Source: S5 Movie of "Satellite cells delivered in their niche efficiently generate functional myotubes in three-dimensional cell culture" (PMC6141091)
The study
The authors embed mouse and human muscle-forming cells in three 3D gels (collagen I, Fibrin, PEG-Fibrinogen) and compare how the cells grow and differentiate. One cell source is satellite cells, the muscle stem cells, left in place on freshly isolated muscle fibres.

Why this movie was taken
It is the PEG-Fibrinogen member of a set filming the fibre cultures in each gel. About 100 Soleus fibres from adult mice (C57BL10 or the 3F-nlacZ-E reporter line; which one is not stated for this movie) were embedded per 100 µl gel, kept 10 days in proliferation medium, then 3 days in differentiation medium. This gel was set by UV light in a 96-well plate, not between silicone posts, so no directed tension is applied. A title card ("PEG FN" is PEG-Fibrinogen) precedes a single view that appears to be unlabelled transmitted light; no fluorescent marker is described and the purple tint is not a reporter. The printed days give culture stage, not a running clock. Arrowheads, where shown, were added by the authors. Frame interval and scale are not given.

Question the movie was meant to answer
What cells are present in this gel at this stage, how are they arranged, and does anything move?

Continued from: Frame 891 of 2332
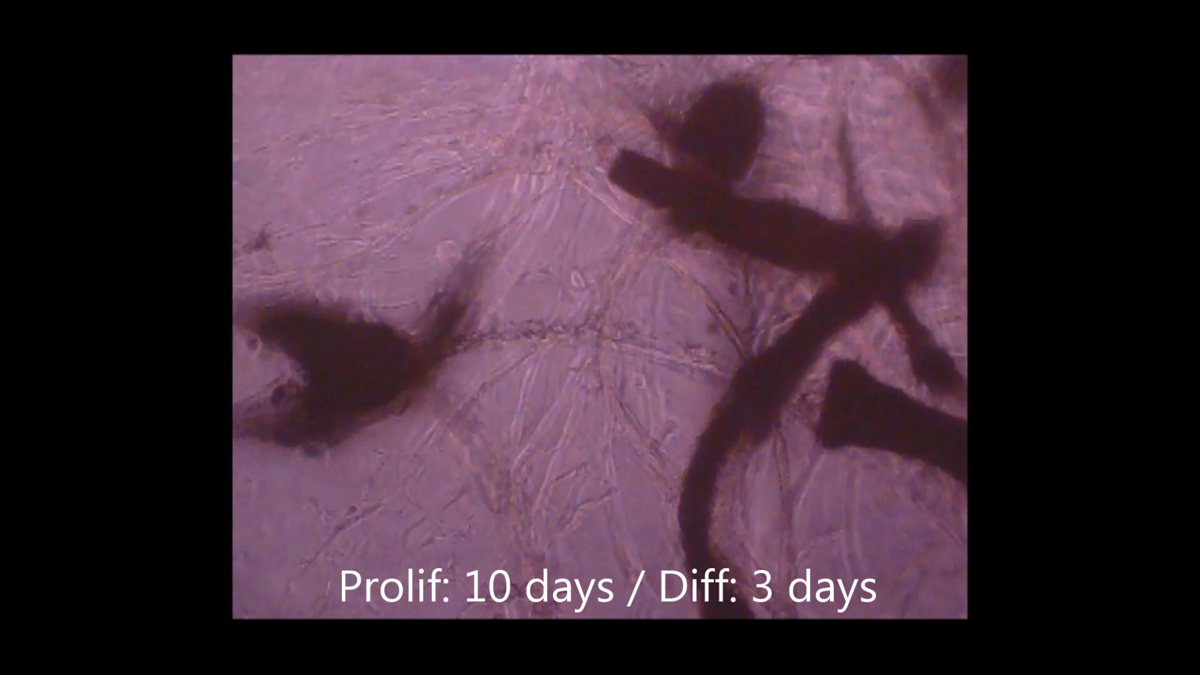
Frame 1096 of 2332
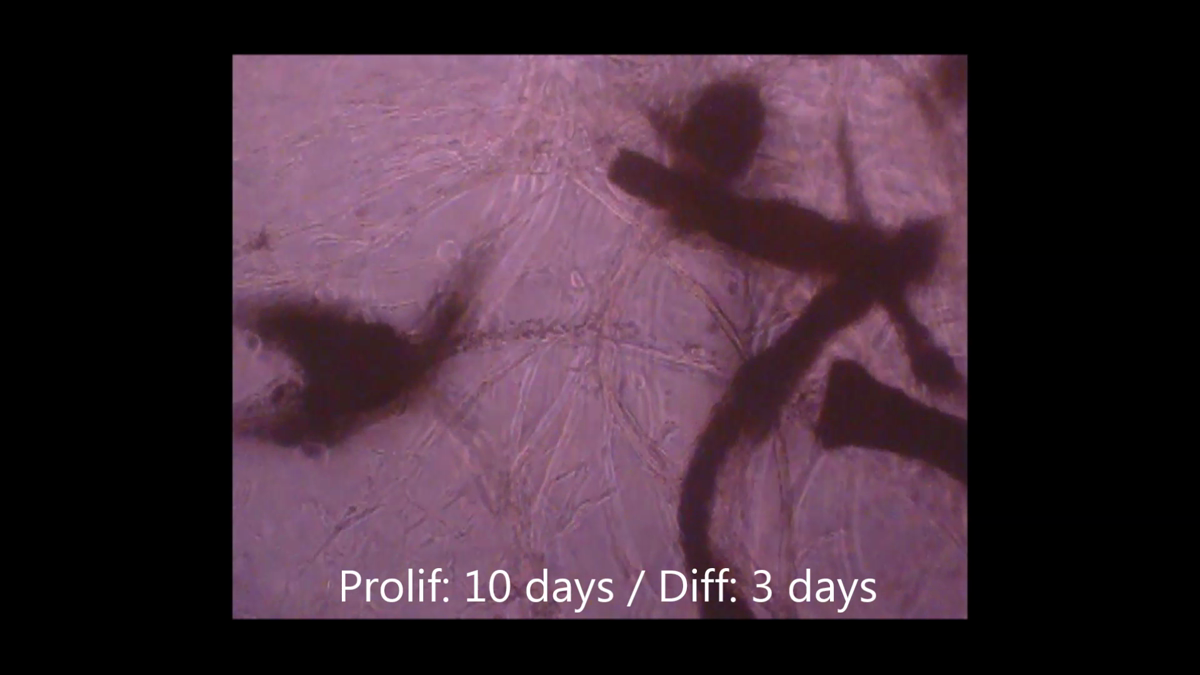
The curved, granular strand carries its burst to an end. It twitches repeatedly until about frame 981, relaxing most of the way between twitches, then lengthens gradually and is back near its resting course by about 1030, after one isolated twitch near 1009. A burst with a definite start and stop suggests excitation that comes in bouts, perhaps a run of action potentials or calcium release that then stops, though nothing here reports membrane voltage or calcium.

While the strand is active, neighbouring cells, the beaded row and the dark rounded body jerk with it; when it stops, they quieten. The fan of long cells at the blunt tip continues small, regular movements of its own afterward, so it is probably driven by other myotubes. The fibres do not visibly shorten, and no cell moves to a new place.

The beads and the cells crossing their row do not share one sharp focal plane, so cells probably occupy some thickness of the PEG-Fibrinogen. Contraction shows that some are muscle cells, although without visible nuclei the number fused into each myotube is unknown.

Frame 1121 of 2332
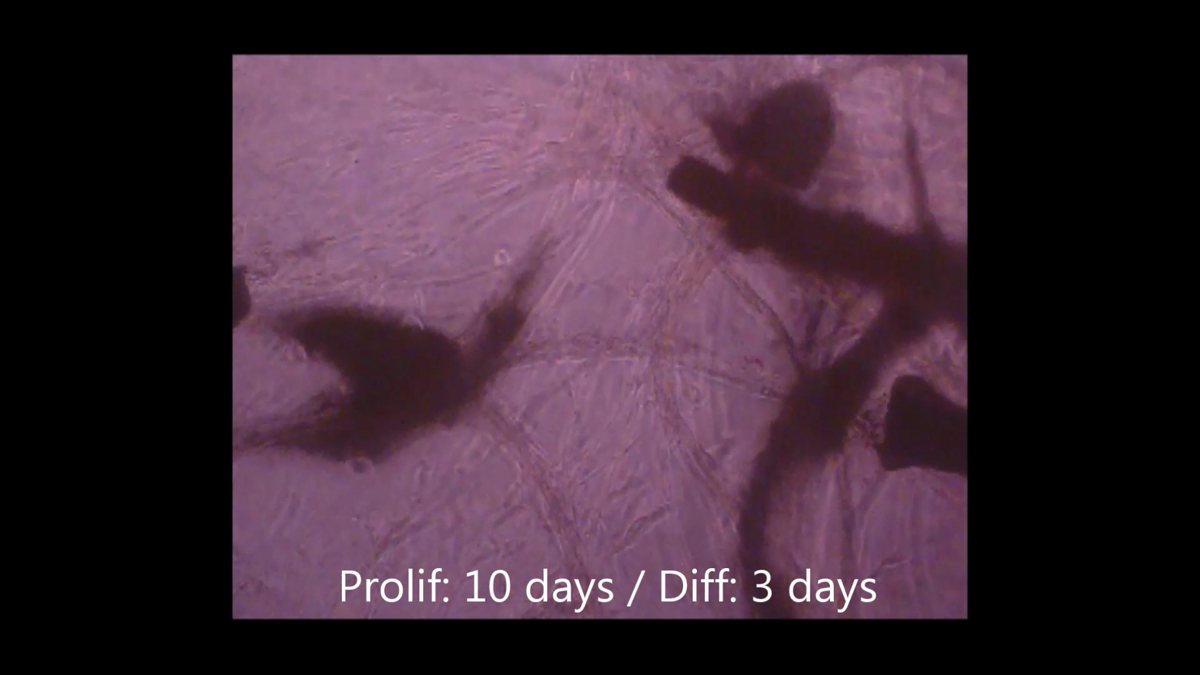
The culture shows no new event: the movie dissolves to another take of the same scaffold, slightly displaced and at a different focus. The fibres, clump and strands all reappear in the same arrangement, so their apparent shift is not contraction or migration.

The new focal level brings out the curved, granular strand that twitched in the last take. It runs from beside the blunt-tipped body down toward the long fibre, as a band of several thin cells or matrix threads side by side. The strand from the clump meets or crosses it, and a separate thin, straight cell continues from there to the long fibre. If they join, the cells form a branched network between fibre remnants, which could spread one strand's pull in several directions.

A second strand, barely visible before, leaves the underside of the clump and curves away into the gel, while the clump's tapered prong continues into long cells heading toward the fan near the blunt-tipped body. Cells thus radiate from the clump in several directions, which fits outgrowth from fibre remnants or cells drawn into cables anchored there. Twitching cannot be judged across the dissolve.

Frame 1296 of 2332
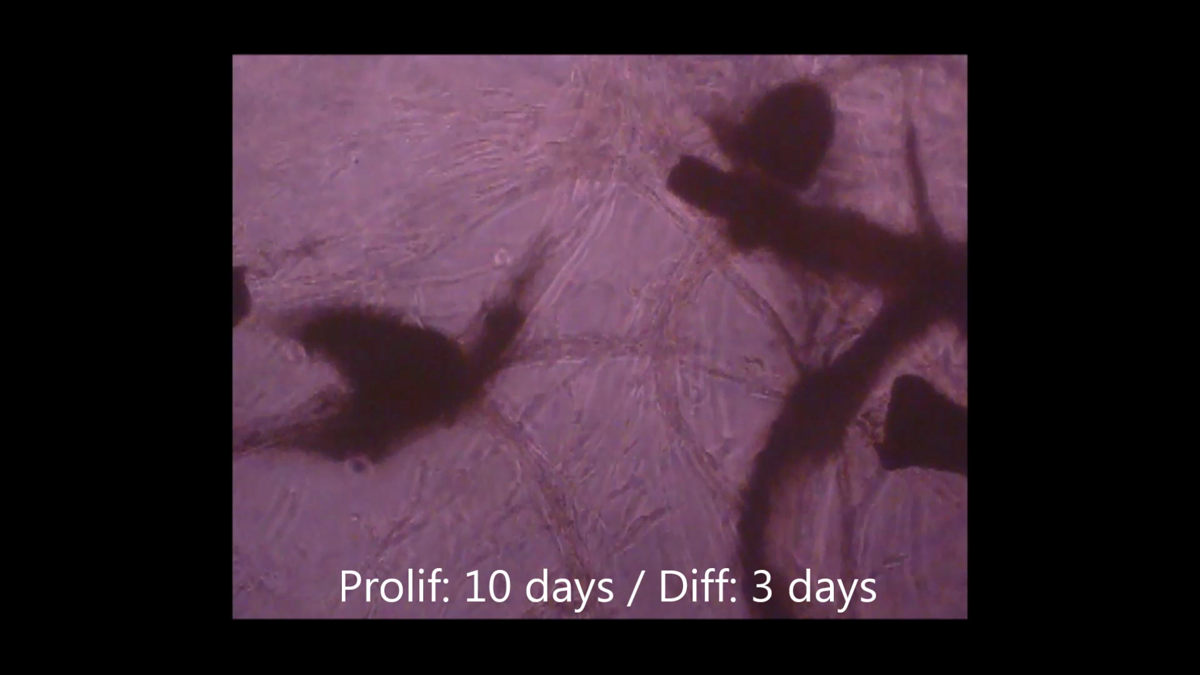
The curved, granular strand contracts again, in a bout with rest on either side. It is bowed and still until about frame 1149, then straightens repeatedly, about ten times as sampled between 1161 and 1261, and returns to its bowed course by about 1281. Each strong twitch carries its middle sideways toward the long fibre by some 40% of the strand's own width. A bowed cable held at both ends should do exactly this when it shortens, so the force probably comes from myotubes running along it.

The pull spreads well beyond the strand. Cells on both sides converge on it, the straight cell, or pair of cells, near the long fibre shifts, and the dark rounded body behind the blunt-tipped one jerks in step. Force is therefore passed through cell contacts and gel to the remnants, which serve as anchors in a culture without posts. Cells far out in the gel barely move, so this is not the dish shaking.

The sharp onset and gradual return resemble the earlier bout, so the same strand is probably intermittently excitable. No cell migrates, and without visible nuclei fusion is inferred from function, not seen.

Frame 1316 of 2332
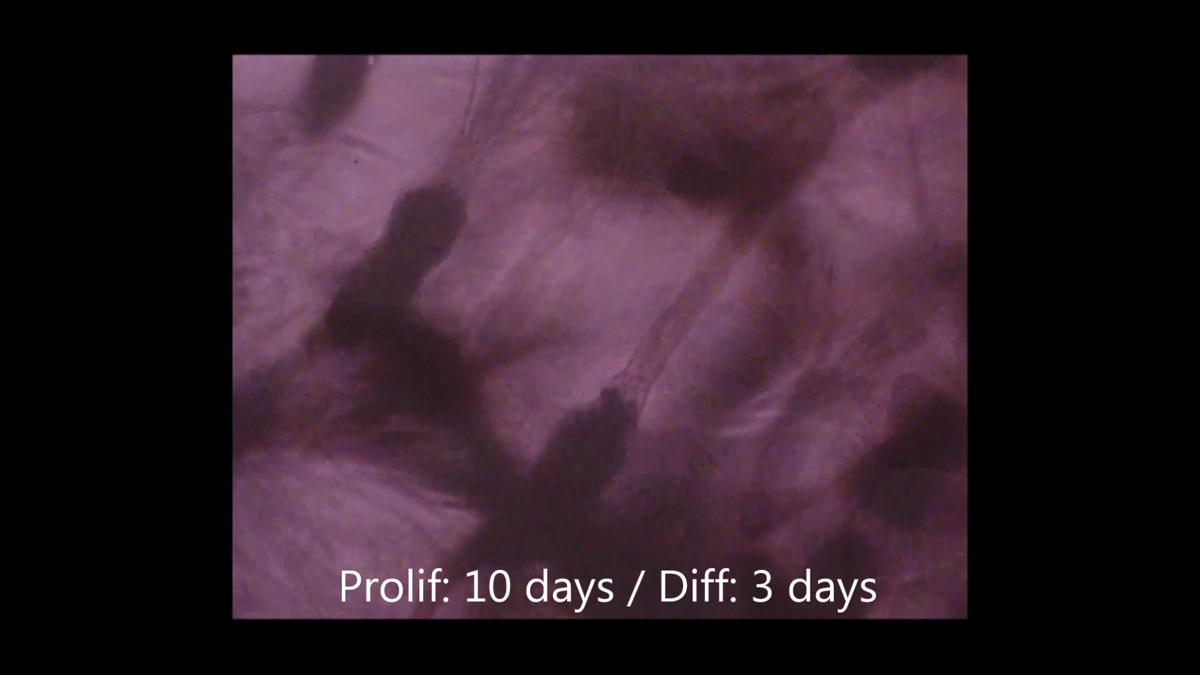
The culture did not reorganise here: the movie dissolves to a field I cannot match to the earlier ones, and the merging and fading of dark bodies is two fields overlapping, not contraction.

In this field, cells again link the thick, opaque bodies that are probably fibre remnants. A broad, nearly parallel-sided band leaves the ragged tip of one body and runs straight past a blurred mass, which may lie at another depth, while a thinner strand continues from the rounded end of another. These probably are cables of aligned cells held between anchors, repeating the earlier layout. Because the band continues in line with the body, it could instead include an emptied basal lamina sleeve, left when a fibre retracted and now lined by cells; in injured muscle, such "ghost fibres" guide satellite cell progeny.

Long cells also sweep in a fan toward the large lower remnant. Remaining traces of the old field make some contacts uncertain, and fusion and contraction cannot be judged yet.

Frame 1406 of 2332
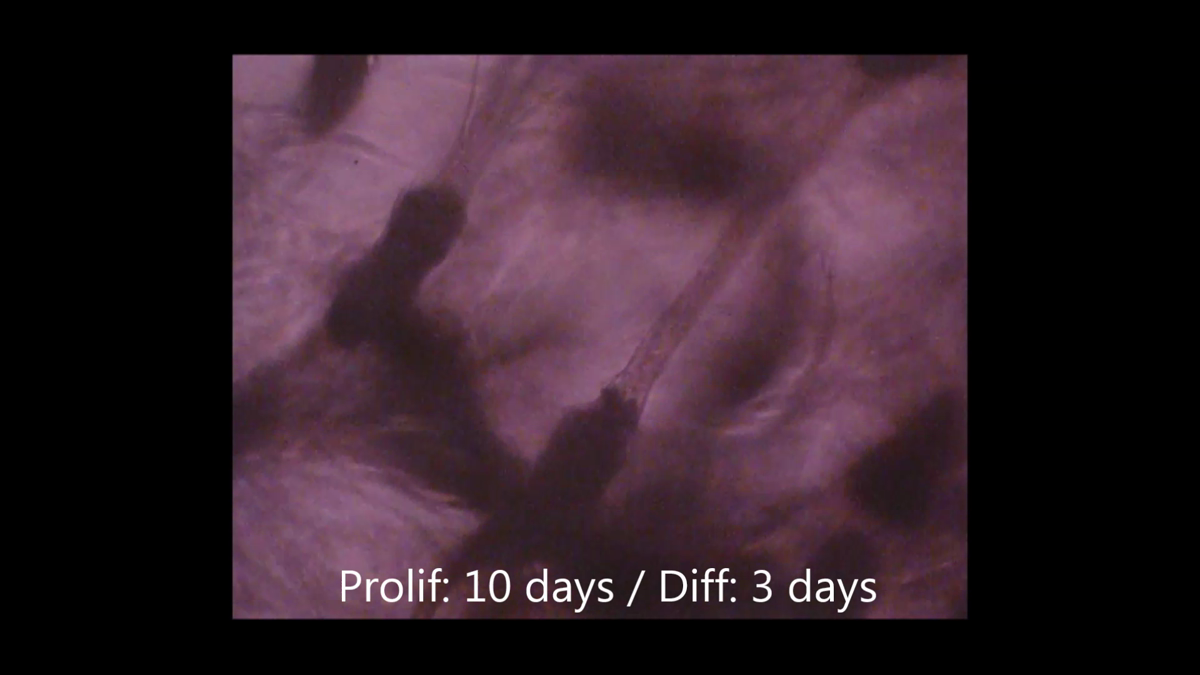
The band and the ragged tip it leaves are tugged together a few times: near frames 1333, 1345 and 1389 both jerk briefly along the band's length, by about a pixel, and spring back while most of the field stays still. The movement is faint, but two neighbouring stretches show it at the same moments, so I read it as a weak twitch in or near the band, not flicker. A myotube running along the band is the simplest source; a cell hidden beneath the remnant pulling on both would look the same.

This bears on what the band is. Its nearly parallel sides, granular interior and alignment with the body still allow an emptied basal lamina sleeve, but an empty sleeve could not contract. If it is a sleeve, satellite cell progeny have probably lined it and formed muscle inside, as they do in regenerating muscle; a cable of aligned myotubes is equally possible.

The upper part of the band and the thin, curved cell beside it show no matching jerk. The other opaque bodies and fine strands hold their positions, and without visible nuclei fusion remains unresolved.

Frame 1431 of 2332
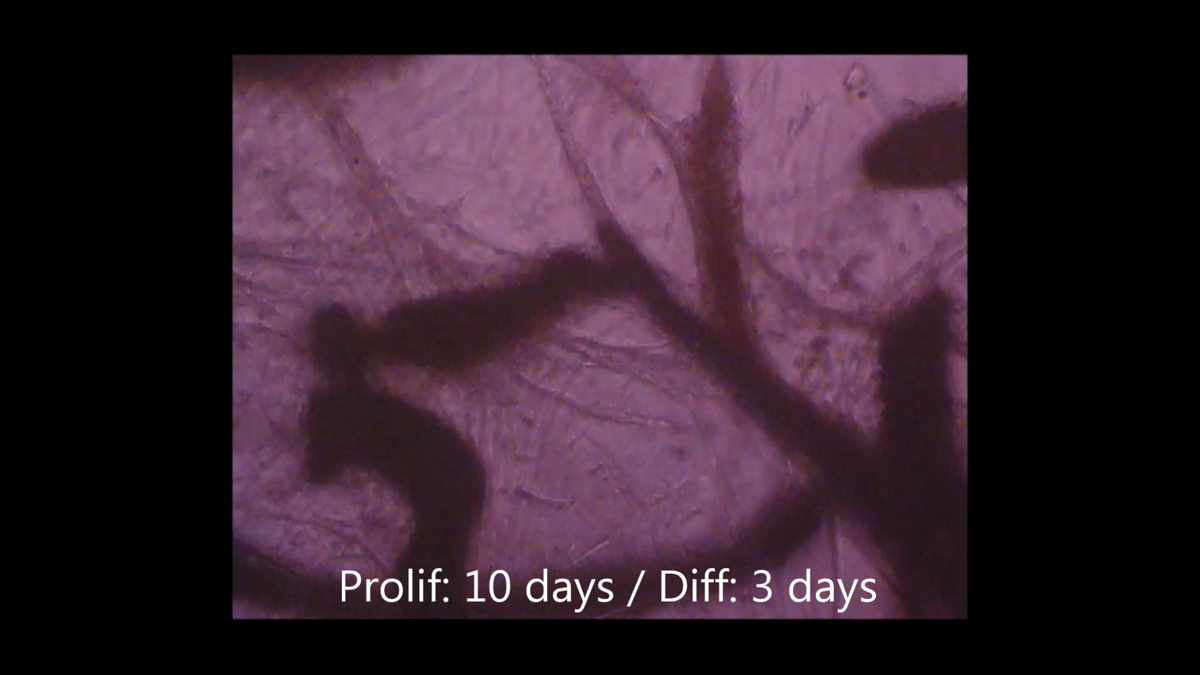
The culture did not reorganise here: the movie dissolves to another field, which I cannot match to the earlier ones, so the fading ragged-tipped body and the emerging bent bodies are not contraction.

In this field, cells have spread through the gel between thick, opaque bodies, probably fibre remnants, that meet or overlap. Long, thin cells sweep from the bent body across the open gel, a near-parallel set lies beside the hooked one, and shorter cells between them point in several directions. Alignment therefore seems local, strongest near the remnants, as expected without imposed tension.

A tapered, less opaque structure joins a slender strand in a Y. It could be a thinner surviving fibre or a dense bundle of myoblasts or myotubes. Another pale strand continues from a pointed fibre tip but narrows, so it looks more like a cell cable than an emptied sleeve. Small round bodies near a junction may be rounded or dying cells. Fusion and twitching cannot yet be judged.

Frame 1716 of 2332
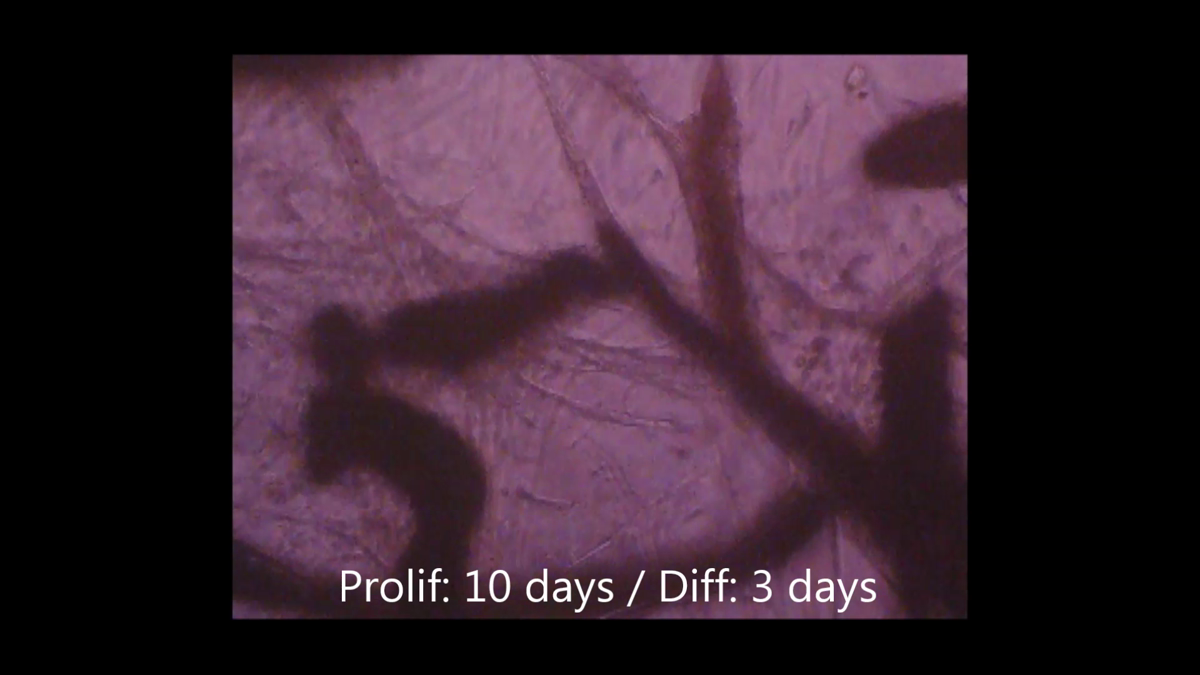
The slender cells crossing the open gel below the bent body contract rhythmically throughout this stretch. A long cell that curves down toward the lower fibre is pulled inward and let go again and again, and the thin cells beside it move with it toward the bent body. The repeats come about every eight frames as sampled, too close to the sampling limit for the true rate to be trusted, but their regularity and full return fit spontaneously twitching myotubes.

A second, separate motion is at work near the web. The smooth-ended dark body across the gel from the tapered structure jerks toward the web, together with nearby cells, until about frame 1640, then almost stops while the slender cells carry on. At least two contractile groups are therefore active, and one has fallen silent, perhaps through fatigue or because its bout of excitation ended. The dark body itself is probably cargo, pulled by cells near it.

A granular web fills the angle between the tapered structure, the oblique fibre and the upright body, with a smooth concave edge that moves little. Like the earlier arched web, it probably holds a steadier tension between stiff remnants. No cell migrates.

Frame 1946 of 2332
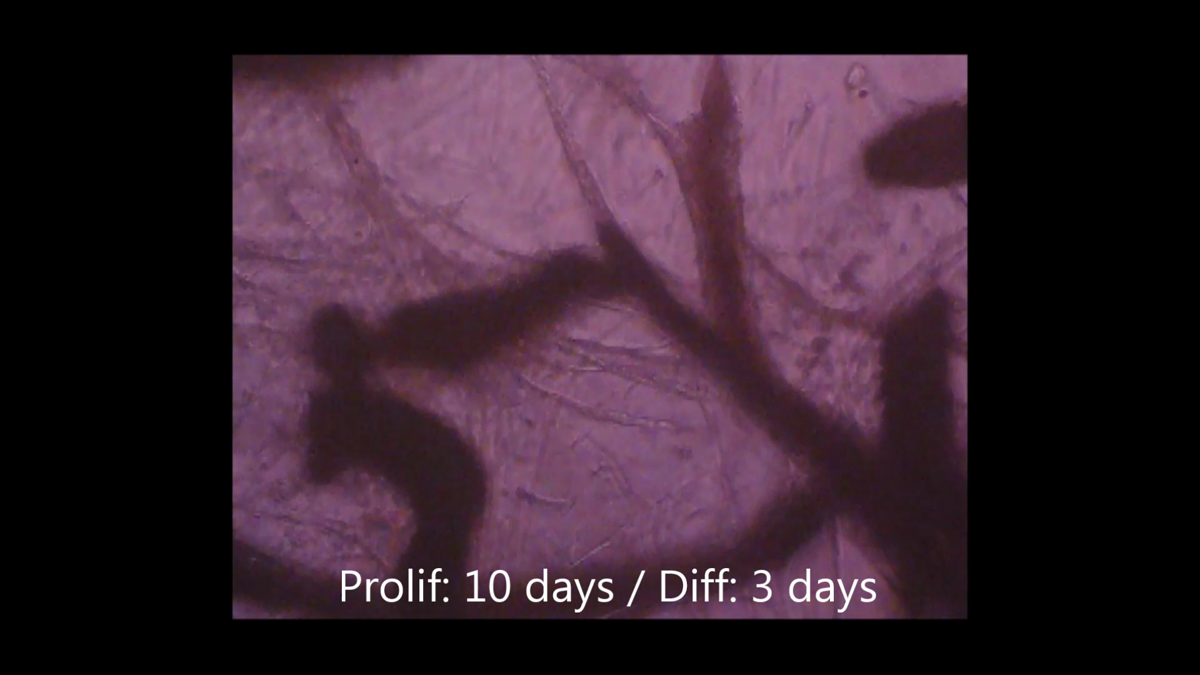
The slender cells in the open gel go on contracting with undiminished strength, so this is sustained rhythmic activity and not a single bout. The curved cell and its thin neighbours are still pulled toward the bent body and released about every eight frames as sampled. Keeping up that rhythm requires calcium to be cleared and membrane excitability restored after every twitch, so these cells are probably fairly mature myotubes, even without visible nuclei or striations.

The smooth-ended dark body near the web, which had been jerking, stays almost still, and its silence beside continuing activity again argues for separate contractile groups. A granular strand on the other side of the bent body makes smaller movements partly in time with the slender cells. It may be pulled through the remnant they share, or contain myotubes of its own.

The arched edge between the tapered structure and the upright body keeps nearly the same sag, moving only faintly. A steady arc fits balanced tension, though a set matrix no longer being pulled would look the same. The remnants do not visibly shorten, and no cell crawls to a new place.

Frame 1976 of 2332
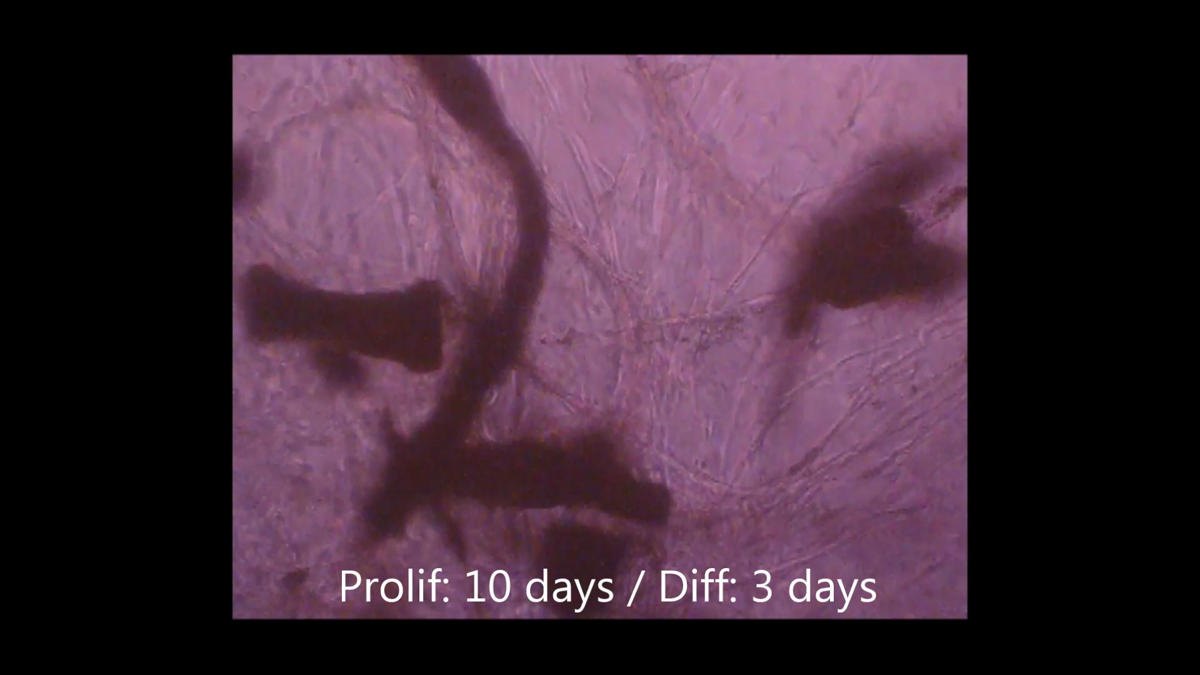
The culture did not reorganise here: the movie dissolves to a field that appears to be the earlier one with the clump. The curved long fibre, the waisted stump beside it, the blunt-tipped body and the clump with its tapered prong all recur, so the merging of dark bodies is not contraction. The same overall arrangement suggests a stable scaffold, although the time between takes is unknown.

At this focus, the cells form a fuller network. Long, thin cells sweep in a shallow arc past the blunt tip and splay into the gel, roughly parallel to their neighbours, while the prong tapers toward that fan. The beaded strand toward the long fibre runs beside fine straight cells that reach the clump. Local parallelism without posts fits guidance by fibres and neighbouring cells, probably with shared tension. The long, smooth cells in the sweep are plausible myotubes, but without visible nuclei or striations fusion is unproven, and twitching cannot be judged across the dissolve.

